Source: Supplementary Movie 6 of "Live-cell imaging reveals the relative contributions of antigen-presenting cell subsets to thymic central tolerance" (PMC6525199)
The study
The authors use two-photon microscopy of live mouse thymic slices to follow thymocytes among antigen-presenting cells while monitoring intracellular calcium, a proxy for T-cell receptor signalling.

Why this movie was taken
It is a close-up example of single-cell behaviour and calcium readout. OT-I CD8 single-positive thymocytes (Rag2-/- background; receptor specific for ovalbumin peptide on MHC-I) were placed on a RIP-mOVA slice, which expresses transmembrane ovalbumin as a model tissue-restricted self-antigen. Dendritic cells carry the CD11c-EYFP reporter (yellow); other antigen-presenting cells, including AIRE+ medullary epithelial cells, are unlabelled. Thymocytes are pseudocoloured by Indo1 emission ratio: white is high calcium, purple low. Lines are thymocyte paths, colour-coded for time. Single panel, maximum intensity projection through 40 µm depth, so overlap in the image need not mean contact. One frame every 15 s for about 15 min; clock printed. Scale bar 5 µm.

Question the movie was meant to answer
How do a thymocyte's calcium level and movement behave over time, and how do they relate to its position relative to labelled dendritic cells?

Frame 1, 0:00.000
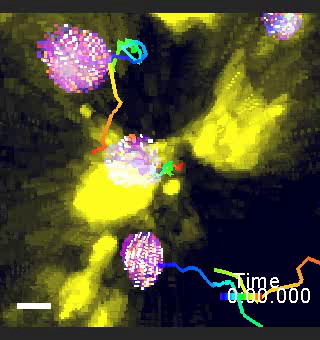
This is a piece of living thymic medulla, where newly made T cells are tested for self-reactivity. OT-I CD8 thymocytes, which carry a single receptor specificity because they lack Rag2, crawl among cells displaying self-peptides on MHC-I. In RIP-mOVA thymus, AIRE+ medullary epithelial cells produce ovalbumin, and dendritic cells can acquire antigens from them and present them too [PMC4528182]. From other work, receptor engagement activates PLCγ, and IP3 then releases stored calcium and opens plasma-membrane calcium channels. Calcium rise and migratory arrest go together when thymocytes meet a strong deleting peptide [PMC3660248], though for an AIRE-dependent antigen they were reported to keep moving within confined zones. The movie asks whether calcium and slowing coincide, and whether they occur at CD11c-EYFP dendritic cells or at unlabelled presenters.

At the start, the central thymocyte overlaps a rounded dendritic cell body, as a cell in contact would, but the projection could stack separate cells. Its pale side over the dendritic cell is not evidence of signalling: EYFP adds to the thymocyte's pseudocolour where they overlap, and the ratio colour beneath shows no clear excess there. The other thymocytes, largely clear of bright dendritic cell bodies, show mixed, noisy ratios, so they cannot yet be called quiescent or signalling. One frame cannot show motility, but the pre-drawn paths indicate that the central cell will stay confined while two neighbours range farther.

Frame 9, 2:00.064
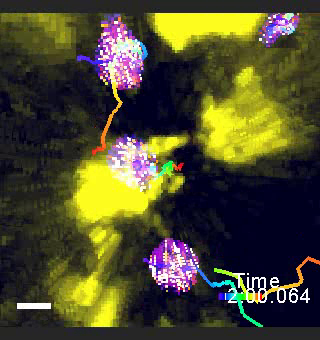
The central OT-I thymocyte stays held at the dendritic cell while its neighbours migrate, so movement begins to separate the cells although calcium does not. Over two minutes it barely shifts, while the upper and lower thymocytes travel roughly 7 and 5 µm; the upper one also passes from round to lobed to elongated, consistent with active crawling through the medulla.

The central cell looks palest toward the dendritic cell, and more of it pales around 1:15 to 1:30 as an EYFP-bright process extends over it. That is what added EYFP alone would produce, so it gives no separate sign of TCR signalling. The dendritic cells reshape their processes without the central thymocyte leaving, so the contact may be sustained from both sides.

The upper thymocyte shows more full-ratio pixels between 0:45 and 1:30, about a third of the cell at most, and about a fifth again by 2:00, while it keeps advancing. This could be a brief calcium rise too weak to stop it, although it is also emerging from an EYFP haze that mutes such pixels. The lower thymocyte fluctuates without a sustained rise. Whether the dendritic cell presents ovalbumin cannot be seen.

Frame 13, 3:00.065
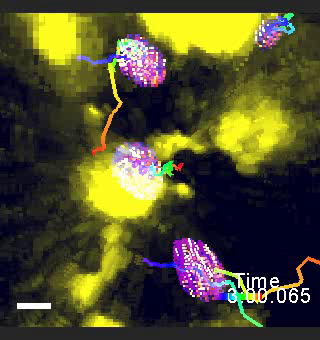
The central OT-I thymocyte settles further over the same dendritic cell, so its confinement is better supported even though its calcium remains unreadable there. It shifts only about 1.5 µm, mostly toward the dendritic cell body, and from 2:45 a larger part of it overlaps EYFP and looks solidly pale. The contact may be broadening, but the paling is expected from the added EYFP, and the ratio colour beneath is similar on both sides. That evenness is biologically reasonable, because free calcium usually equilibrates across such a small cell within seconds.

The lower thymocyte provides the contrast: after barely moving for 15 s, it crawls nearly 4 µm away and lengthens, with a mostly low, speckled ratio. The upper thymocyte drifts about 3 µm as its ratio rises briefly around 2:30 to 2:45, then falls by 3:00, without a clear stop. The dendritic cell keeps remodelling its processes without releasing the central cell.

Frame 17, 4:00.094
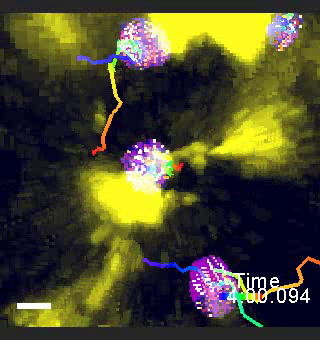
The central OT-I thymocyte loosens its overlap with the dendritic cell but does not leave, so its confinement continues while the apparent contact shrinks. It rounds up and shifts under 2 µm away as the dendritic cell body edges the other way. Its pale zone contracts to a cap over the remaining overlap, with more paling where a neighbouring EYFP-bright process crosses it. Because the paling comes from added EYFP, its shrinkage reports the smaller overlap and not weaker TCR signalling.

The upper thymocyte lingers beside a large dendritic cell and shifts about 1 µm from 3:45 to 4:00, with its edge pale just where it meets the EYFP, again an effect of overlap. Elsewhere its full-ratio pixels become scarcer than in the first three minutes, so meeting this dendritic cell brings no visible calcium rise.

The lower thymocyte crawls about 3 µm by 3:30, then pauses without a clear ratio rise, suggesting that brief stops need not reflect antigen recognition.

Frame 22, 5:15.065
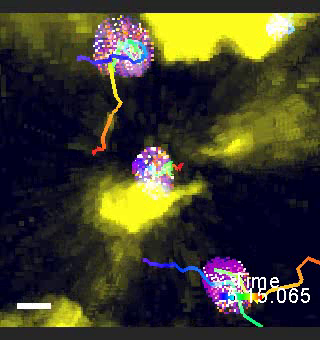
The central OT-I thymocyte stays with one dendritic cell even as a second lets go, so the first contact is probably enough to hold it. The neighbouring dendritic cell withdraws the process beside it from about 4:30, yet the thymocyte shifts only about 1 µm. Its pale zone is largest around 4:30, thins to speckle by 5:00 and partly returns by 5:15, in step with how much of it overlies bright EYFP. The changing overlap accounts for this, so fluctuating TCR signalling is not shown.

The upper thymocyte shows a reversible encounter: it backs off about 3 µm from the large dendritic cell, mostly by 4:45, and its pale edge disappears as they separate. Once clear, around 4:45 to 5:15, it has few full-ratio pixels, which fits a brief contact that left no lasting calcium signal. At that dendritic cell's far end, another thymocyte, partly in view since the start, becomes uniformly pale by 5:15 as EYFP covers the little of it that remains visible. Its calcium cannot be read there.

The lower thymocyte creeps about 2 µm with a mostly low ratio, away from bright dendritic cell bodies.

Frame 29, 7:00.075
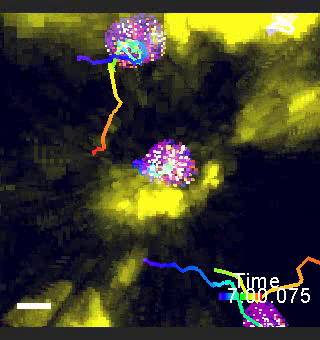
The central OT-I thymocyte shifts about 2 µm along its dendritic cell without leaving, so its confinement holds while its one-sided paling dissolves. A pale cap fills the overlap at 5:45 and shrinks at 6:00. By 6:30, as the thymocyte rounds up and clears most of the EYFP, the cap is gone, showing that it belonged to the overlap. High Indo1 values are scattered across the whole cell by 6:45 to 7:00, more densely than in the lower thymocyte. With little EYFP over it, this is the clearest view so far, and it could be a modest cell-wide calcium rise, though noise remains possible. The dendritic cell still lies beside it, with a bright process at its flank; the neighbouring dendritic cell extends a lobe from about 5:45 and withdraws it by 6:45.

The upper thymocyte again approaches the large dendritic cell, pales only where EYFP overlaps it at 5:45 to 6:00, then retreats by 6:45 with few full-ratio pixels. It is probably re-sampling this dendritic cell without a calcium response. The lower one pauses until 5:45, then elongates and crawls toward the field edge with a mostly low ratio, still partly in view at 7:00.

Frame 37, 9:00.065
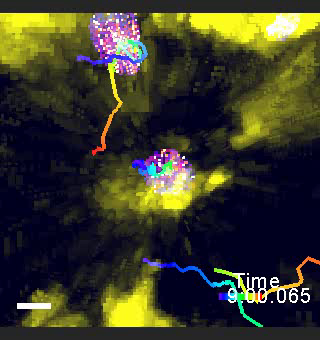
The central OT-I thymocyte swings back onto its dendritic cell, so the partial separation around 7:00 was movement within a lasting association. It stays mostly clear until 7:15, touches again by 7:30 and overlaps more from 8:00, ending about 1.3 µm closer, while the dendritic cell's brightest part gathers beneath it. The scattered high Indo1 values thin out, especially on its exposed far side by 8:45, arguing against a sustained cell-wide calcium rise. A pale cap reappears by 9:00 with the overlap, as added EYFP predicts, so it does not show renewed TCR signalling.

The upper thymocyte slowly leaves the large dendritic cell, whose near edge also retreats, then moves after 8:15 toward another EYFP-bright area without a sustained ratio rise. At the large cell's far end, the thymocyte fragment stays pale and nearly still beneath EYFP, which says nothing reliable about its calcium.

The lower thymocyte leaves the field by 8:15, with a low ratio. Below, a dendritic cell extends a process into open medulla, probably sampling.

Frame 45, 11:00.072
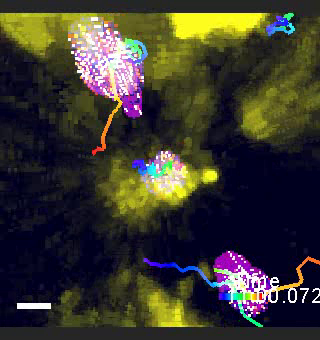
The upper OT-I thymocyte now gives the best candidate for a calcium rise that EYFP overlap alone does not create. From 10:00 its full-ratio pixels roughly double, from little over a tenth to more than a quarter of the cell, as it elongates and advances about 3 µm, extending a low-ratio tip toward the central dendritic cell. Signalling from an unlabelled presenter could do this without full arrest. However, its rear borders an EYFP-bright area, so a labelled dendritic cell is also possible, and its projected area more than doubles from 9:15 to 10:00, partly because it comes fully into view but perhaps also because another thymocyte overlaps it.

The central thymocyte stays confined, shifting under 1 µm. Its pale cap peaks at 9:15 with the overlap and fades as the EYFP beneath dims. Scattered high values across it at 9:45 to 10:15 could be a small, brief calcium rise, but they thin by 10:30 before it pales again toward the dendritic cell.

Another thymocyte appears by 9:45, probably from outside the imaged depth. It elongates, with a low-ratio end and a speckled end, although bright EYFP is absent there; uneven ratios therefore need not mark a dendritic cell contact.

The fragment at the large dendritic cell disappears by 10:45, so its fate is unknown. The lower dendritic cell's process withdraws by 9:15, consistent with transient probing.

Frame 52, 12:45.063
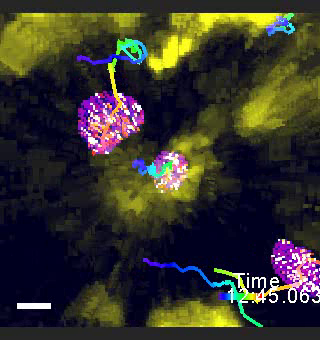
The upper OT-I thymocyte's possible calcium rise proves transient and does not stop it. Its low-ratio tip retracts by 11:15, and by 11:30 the cell is compact with nearly half its pixels at full Indo1 ratio; it then crawls about 7 µm toward the central dendritic cell, nearly half of that within the first 15 s, reshaping its front as it goes. High values remain common in open medulla at 12:00, so an overlapping dendritic cell is not producing them, then thin first at the margins and are clearly sparser by 12:45. This fits a brief TCR signal fading during migration, perhaps too weak or short to cause arrest. Its rear borders an EYFP-bright area until about 11:45, so where the signal began is uncertain.

The central thymocyte shifts under 1 µm. Its dendritic cell loses a small bright bulge, then extends a lobe along another flank by 12:00, probably renewing contact. The pale area follows that EYFP and becomes scattered as it dims, so it does not report calcium.

The newly arrived thymocyte crawls roughly 8 µm with a mostly low, speckled ratio, behaving like an unarrested cell.

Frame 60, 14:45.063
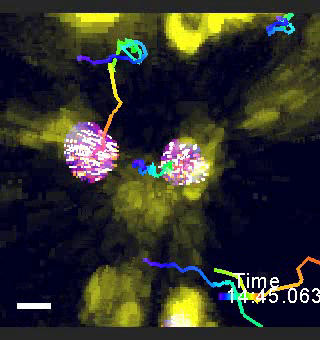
The upper OT-I thymocyte's calcium appears to rise again, and this time it slows. By 13:00 high Indo1 values pack its leading half and fill about 40% of the cell, up from about 15% at 12:45, while it is still moving fast. It covers roughly 3 to 4 µm by 13:30, when the high values peak, then only about 2 µm over the next 75 s while staying compact. The high values thin to about a fifth of the cell by 14:15 and partly return by 14:45, so the signal fluctuates after the slowing begins. The order fits TCR signalling starting to impose a stop, although one cell cannot prove it. The rise starts away from bright dendritic cells, and an EYFP-bright process reaches the cell only around 14:30, so added EYFP cannot explain its start. An unlabelled presenter, possibly an AIRE+ epithelial cell, is plausible, though the central dendritic cell's dim fringe lies close.

The central thymocyte shifts about 2.5 µm along its dendritic cell without leaving. Its pale edge still comes and goes with the bright EYFP at its flank, so its calcium remains ambiguous.

The newly arrived thymocyte crawls out of view by 14:30 without a sustained rise. A pale fragment of another thymocyte appears over the lower dendritic cell, too late and too overlapped to interpret.

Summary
In the medulla, thymocytes crawl between antigen-presenting cells, and TCR recognition of self-peptide can raise calcium, slow the cell and, from other work, lead to deletion [PMC3660248]. OT-I cells should respond to ovalbumin made by AIRE+ epithelial cells or presented by dendritic cells that acquired it.

The central thymocyte stays with one dendritic cell from 0:00 to 14:45. It is confined more than strictly stationary: it creeps about 7 µm net, shifting from the cell body toward the flank, partly separating around 6:30 to 7:15, then returning. Its pale cap follows EYFP overlap.

The upper thymocyte has fairly frequent high ratios until about 3:00, then few while it circles and revisits a large dendritic cell until about 8:00. Its ratio rises from 10:00, peaks at 11:30, falls by 12:45 as it migrates, then rises sharply at 13:00, before it slows, and fluctuates to the end. The lower thymocyte (gone by 8:15) and a later arrival (9:45 to 14:30) migrate through without sustained rises. Dendritic cells repeatedly extend and withdraw processes.

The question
The movie answers this partly. Movement is clear: lasting confinement at a labelled dendritic cell (0:00, 3:00, 11:00, 14:45) contrasts with neighbours that migrate farther. The authors describe this cell as showing sustained activation with elevated calcium, but the movie alone cannot confirm that. EYFP adds to the thymocyte's pseudocolour in the merged projection, so any ratio looks pale over a bright dendritic cell (3:00), and the ratio colour beneath shows no clear excess toward the contact. When most EYFP is clear (7:00), the cell shows scattered high values that soon thin.

The better calcium evidence is the upper thymocyte, whose ratio rises while it migrates (11:00 to 11:30) and again just before it slows (13:00 to 13:30), the second time away from bright dendritic cells. Calcium and slowing can therefore be associated, but not always, and labelled dendritic cell contact is not obviously required. Speckled high pixels are also common in the paper's ovalbumin-free slice, so only large changes within one cell deserve weight. Antigen, true contact and the unlabelled presenter are unseen.

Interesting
First, the upper thymocyte samples one dendritic cell repeatedly, yet shows fewest high-ratio pixels during those visits (3:45 to 9:00) and more after leaving. That dendritic cell may present little ovalbumin, or brief encounters might prime a later response. Confidence is low, from one cell partly cut by the field edge and veiled by EYFP; compare encounter histories in RIP-mOVA and ovalbumin-free slices, with AIRE+ cells labelled.

Second, the central association survives marked dendritic cell remodelling. A mobile, adhesive contact could preserve signalling without a fixed synapse, in keeping with the confined migration reported for an AIRE-dependent antigen [PMC3660248]. EYFP falls across most of the field, so the dimming beneath the thymocyte may be bleaching or focus and not a response. I am fairly confident of the association but not of the mechanism; block LFA-1 or MHC-I during imaging and examine contacts in three dimensions.

Third, two elongated thymocytes at 11:00 show a low-ratio end, apparently the front in the upper cell but probably the rear in the new arrival. Calcium might be compartmentalised, but thin cytoplasm, noise or overlapping cells are likelier, given the inconsistent polarity. Confidence is low; use faster volumetric imaging with a membrane marker and a second calcium sensor.

